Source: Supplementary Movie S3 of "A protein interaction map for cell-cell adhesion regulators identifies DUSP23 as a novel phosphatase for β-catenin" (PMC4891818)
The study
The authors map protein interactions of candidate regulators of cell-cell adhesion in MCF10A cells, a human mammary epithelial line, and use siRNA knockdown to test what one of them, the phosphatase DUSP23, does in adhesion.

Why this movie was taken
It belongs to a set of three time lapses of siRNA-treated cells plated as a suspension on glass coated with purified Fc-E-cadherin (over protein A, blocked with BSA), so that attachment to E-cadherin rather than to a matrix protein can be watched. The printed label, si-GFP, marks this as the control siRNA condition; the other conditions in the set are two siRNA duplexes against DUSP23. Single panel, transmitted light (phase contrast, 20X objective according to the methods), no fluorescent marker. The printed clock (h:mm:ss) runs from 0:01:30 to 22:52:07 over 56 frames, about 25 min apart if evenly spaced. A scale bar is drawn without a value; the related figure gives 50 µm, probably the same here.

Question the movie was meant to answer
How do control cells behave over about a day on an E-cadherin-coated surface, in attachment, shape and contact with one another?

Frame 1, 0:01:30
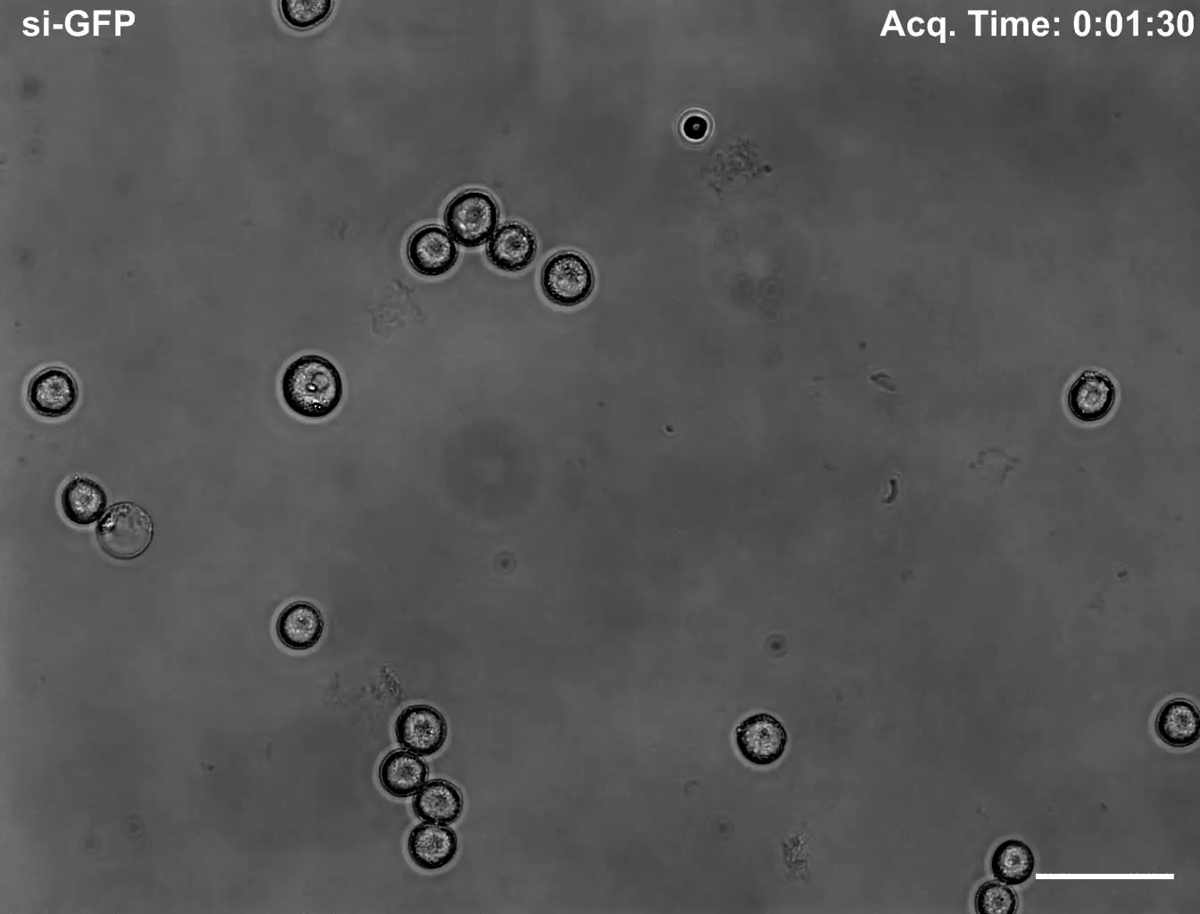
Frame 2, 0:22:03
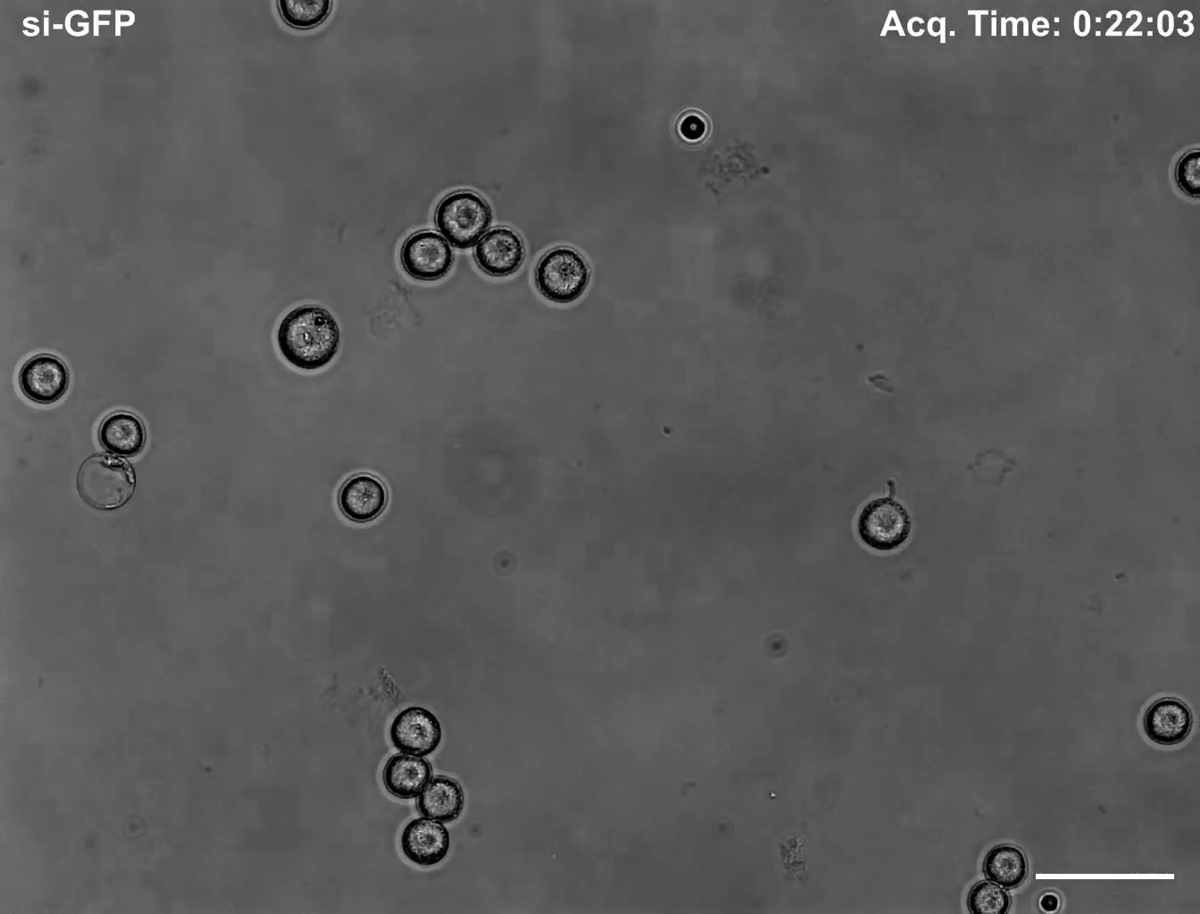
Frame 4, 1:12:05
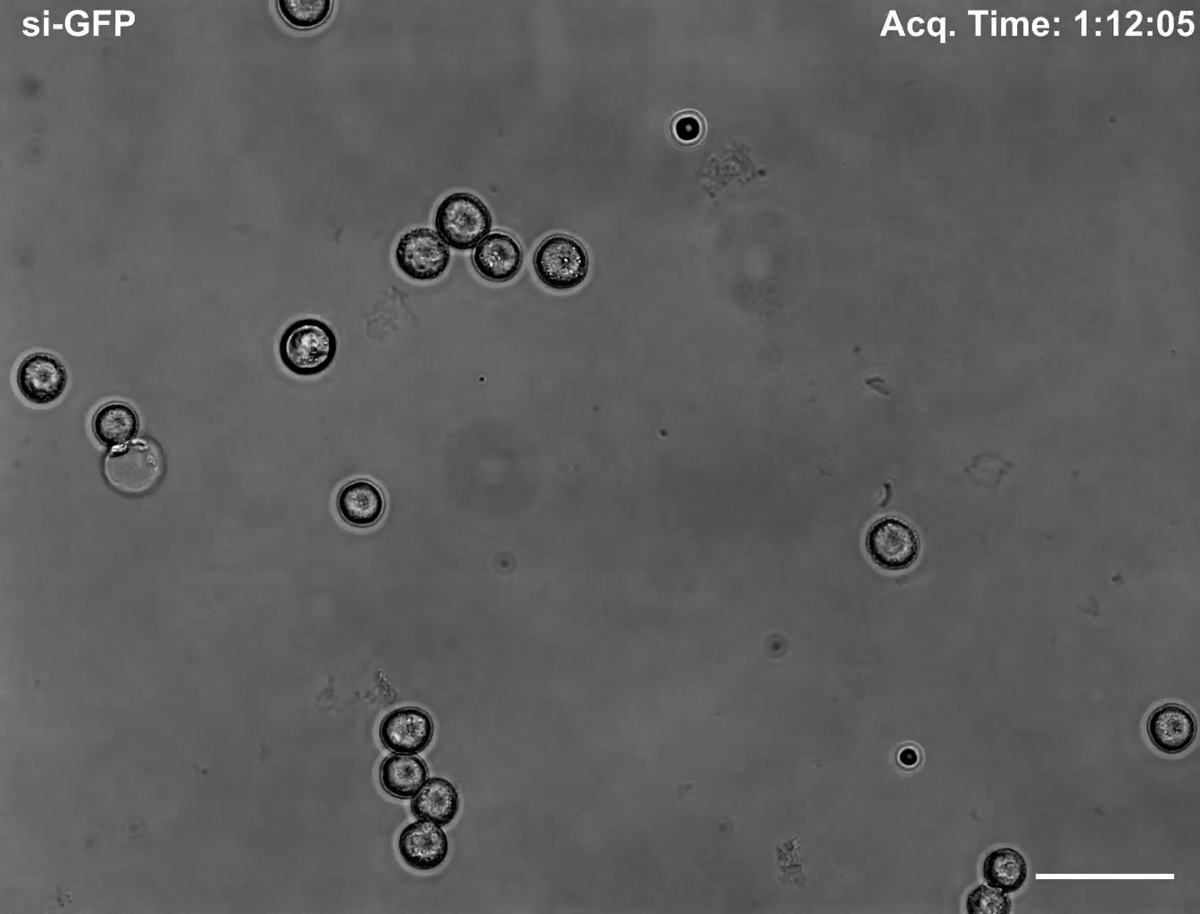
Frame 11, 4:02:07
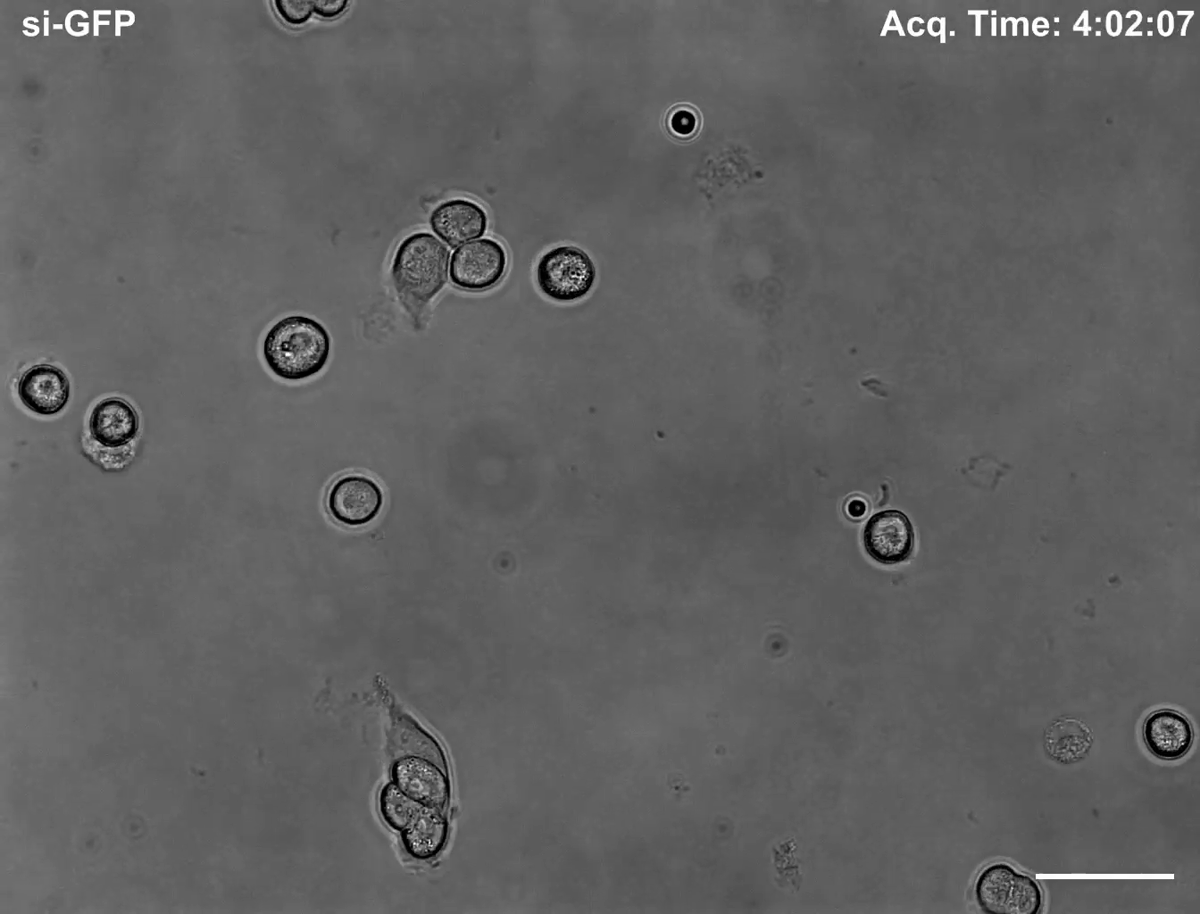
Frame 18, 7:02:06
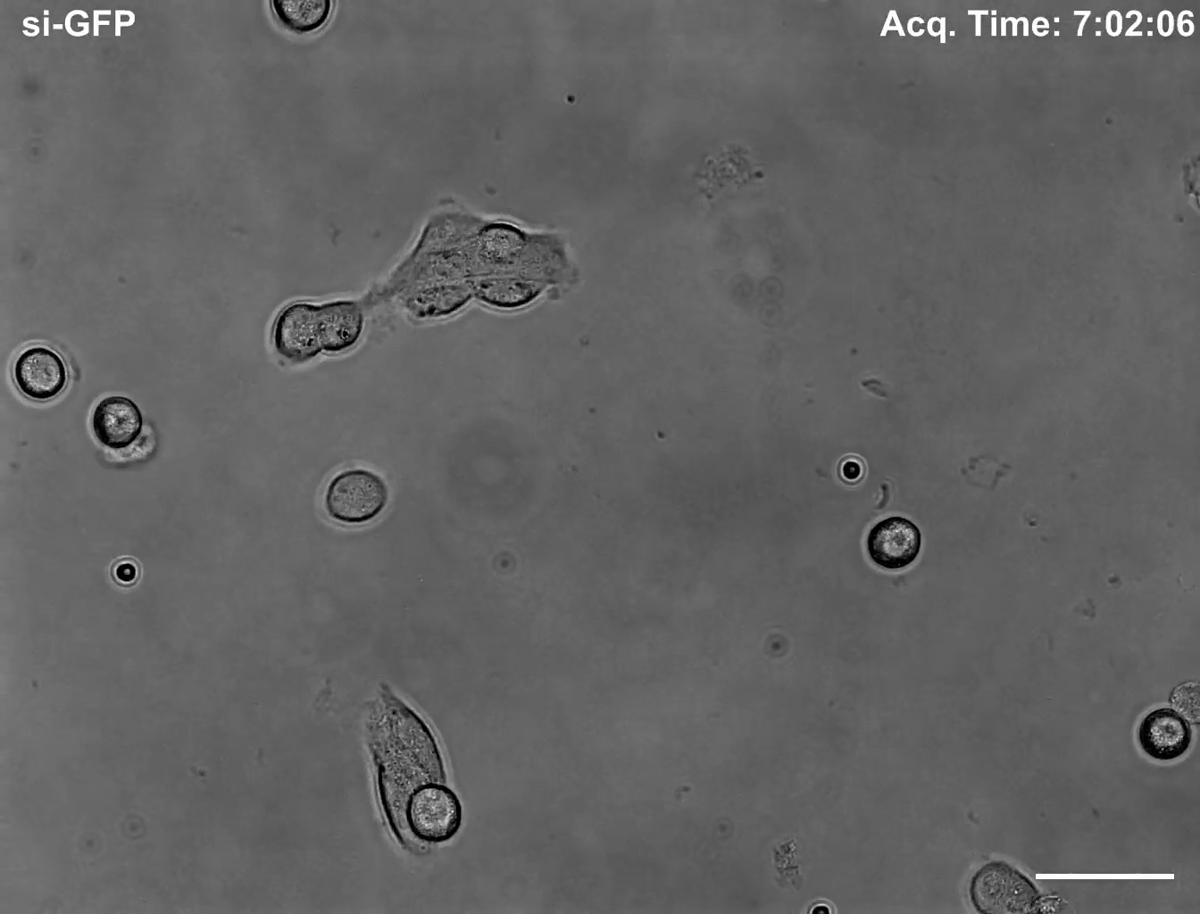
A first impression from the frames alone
The first tapered protrusions of both clusters, and later of the daughter pair, reach pre-existing residue on the glass. Seen: smudges are present from 0:01 beside the upper group and just above the lower chain. By 3:42-4:02 each cluster's first tapered tip points to and reaches its nearest smudge. At 5:42-7:02 the large cell's presumed daughters extend across the same upper smudge and link to the island there. The patch at the top, out of reach of cells, stays visible to the end, and the rounded singles have no obvious smudge beside them. Inference: residue (cell footprints, matrix or membrane left by a detached cell) could offer integrin or membrane ligand and steer or trigger spreading. The pattern 'clustered cells spread first' would then be partly a residue effect rather than a neighbour effect. The central cell spreads slowly and evenly with no visible residue, so residue is not required. The number of cases is very small and proximity could be chance.

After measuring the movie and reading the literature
Cell tips touch old specks while spreading
On cadherin-coated glass, the first pointed tips of two groups of control cells meet smudges that were already there, but a third group and a lone cell flatten at about the same time with no visible smudge against them, and whether smudges guide or hold tips cannot be told from so few cases.

Human mammary cells on glass coated with E-cadherin begin to flatten after about three hours. The first reader noticed that the first pointed processes of two groups meet smudges already on the glass, and asked whether these steer or trigger spreading. The decisive tests, staining the marks, a residue-free coating and blind scoring over many fields, cannot be run here.

The smudges lie on the sample: they drift with the stage and, where no cell comes, persist. Two of three described contacts are seen. The lower chain's top cell lies beside its patch from the start; a tapered tip meets it at frames 10-11 and stays in line until the cells cover it at frame 16. The upper group's tip at frame 11 ends within about 2 px of a thin branch of its smudge, which is not seen again; the main blob is skirted to frame 19. The third is misread: the daughter pair ruffles on both sides, and the link is mainly a process of the island.

A trigger role is unlikely. Of four bodies flattening by frame 12, the bottom-right pair and the central single have no visible mark in contact; the pair loses refractility over the same frames 8-10 as the other two groups. This absence is judged by eye, because the distance measurement failed. One single that touched a speck stayed round for 22 hours.

A guiding or anchoring role is open. Three knockdown cases show tips on marks, one moving a particle. Of six tips picked by eye, four lie within 12 px of residue against about two expected by rotation, p 0.04-0.16; without the lower tip, 0.24-0.42. For 14 main-movie processes p runs from 0.009 to 0.57 depending on how residue near cells is masked. The result depends on the setting, so I do not claim an association. Several processes, including an equal second upper tip, end on clean glass.

The likeliest account, inferred, is that cells spread unaided and catch on what they meet. The paper shows only 0, 12 and 23 h stills, and I found nothing in it on residue. The nearest paper opened shows cancer cells preferring and taking up fibroblast tracks; another shows epithelial footprints that favour spreading. What would be new is only a possible minor case on a cadherin coat, in two groups, with marks of unknown nature.

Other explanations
1. Marks steer or anchor single tips (about 30%). FOR: 2 of 2 first tapered group tips meet marks; three knockdown cases; one particle moved by a tip; p 0.009-0.05 at some settings. AGAINST: blob skirted; second upper tip, lower bottom lamella, duplex-2 upper pole and the pair's left ruffle have no evident residue; p up to 0.57 at others.
2. Visible marks trigger spreading, or explain why clusters spread first (about 5%). AGAINST: 2 of 4 early flattening bodies have none in contact by eye; 1 single that touched a speck stayed round 22 h. A speck of the wrong kind, or unseen ligand, keeps this from zero.
3. Optical dirt or compression (under 2%): they move with the stage and differ between movies, unlike blurred rings common to all three.
4. Branch is a live cell thread: it is there at f1, not visibly joined to a cell.
5. What the marks are (matrix, footprint, membrane, protein A/Fc-cadherin aggregate, dirt) cannot be told in transmitted light.

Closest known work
Nearest: PMC10431708 (opened in part): fibroblasts leave integrin-β5 membrane tracks on glass; cancer cells prefer them, spread along them and take them up by clathrin and actin. Same: process on a pre-existing mark, mark lost after contact. Different: identified tracks, many cells, no cadherin coat. Left as new: only that it may happen, in 2 groups, on an E-cadherin coat, with unidentified marks.
PMC8257581 (opened in part): MDCK and Caco2 footprints with fibronectin and laminin raise early spreading and steer movement. Different: fibronectin lines, known conditioning.
PMC3341393 (opened in part): deposited laminin-332 matrix speeds keratinocyte attachment and spreading. Different: whole-surface matrix.
PMC9786993 (migrasomes, not opened).
No paper found on stray residue as a confounder in E-cadherin-Fc assays.

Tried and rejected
Segmentation of tips failed, merging residue with cells through the halo; tips were read by eye. First residue map counted background texture (26% of free field within 10 px). The stricter map hides marks within about 11 px of cells and gave the lower tip 10 px; re-adding that patch gave 0 px but biases toward a hit; a looser mask counts halos as residue. Nearest-mark distance failed, 6.1 px for every body. Template loss does not separate cover from removal. Focus change rejected.

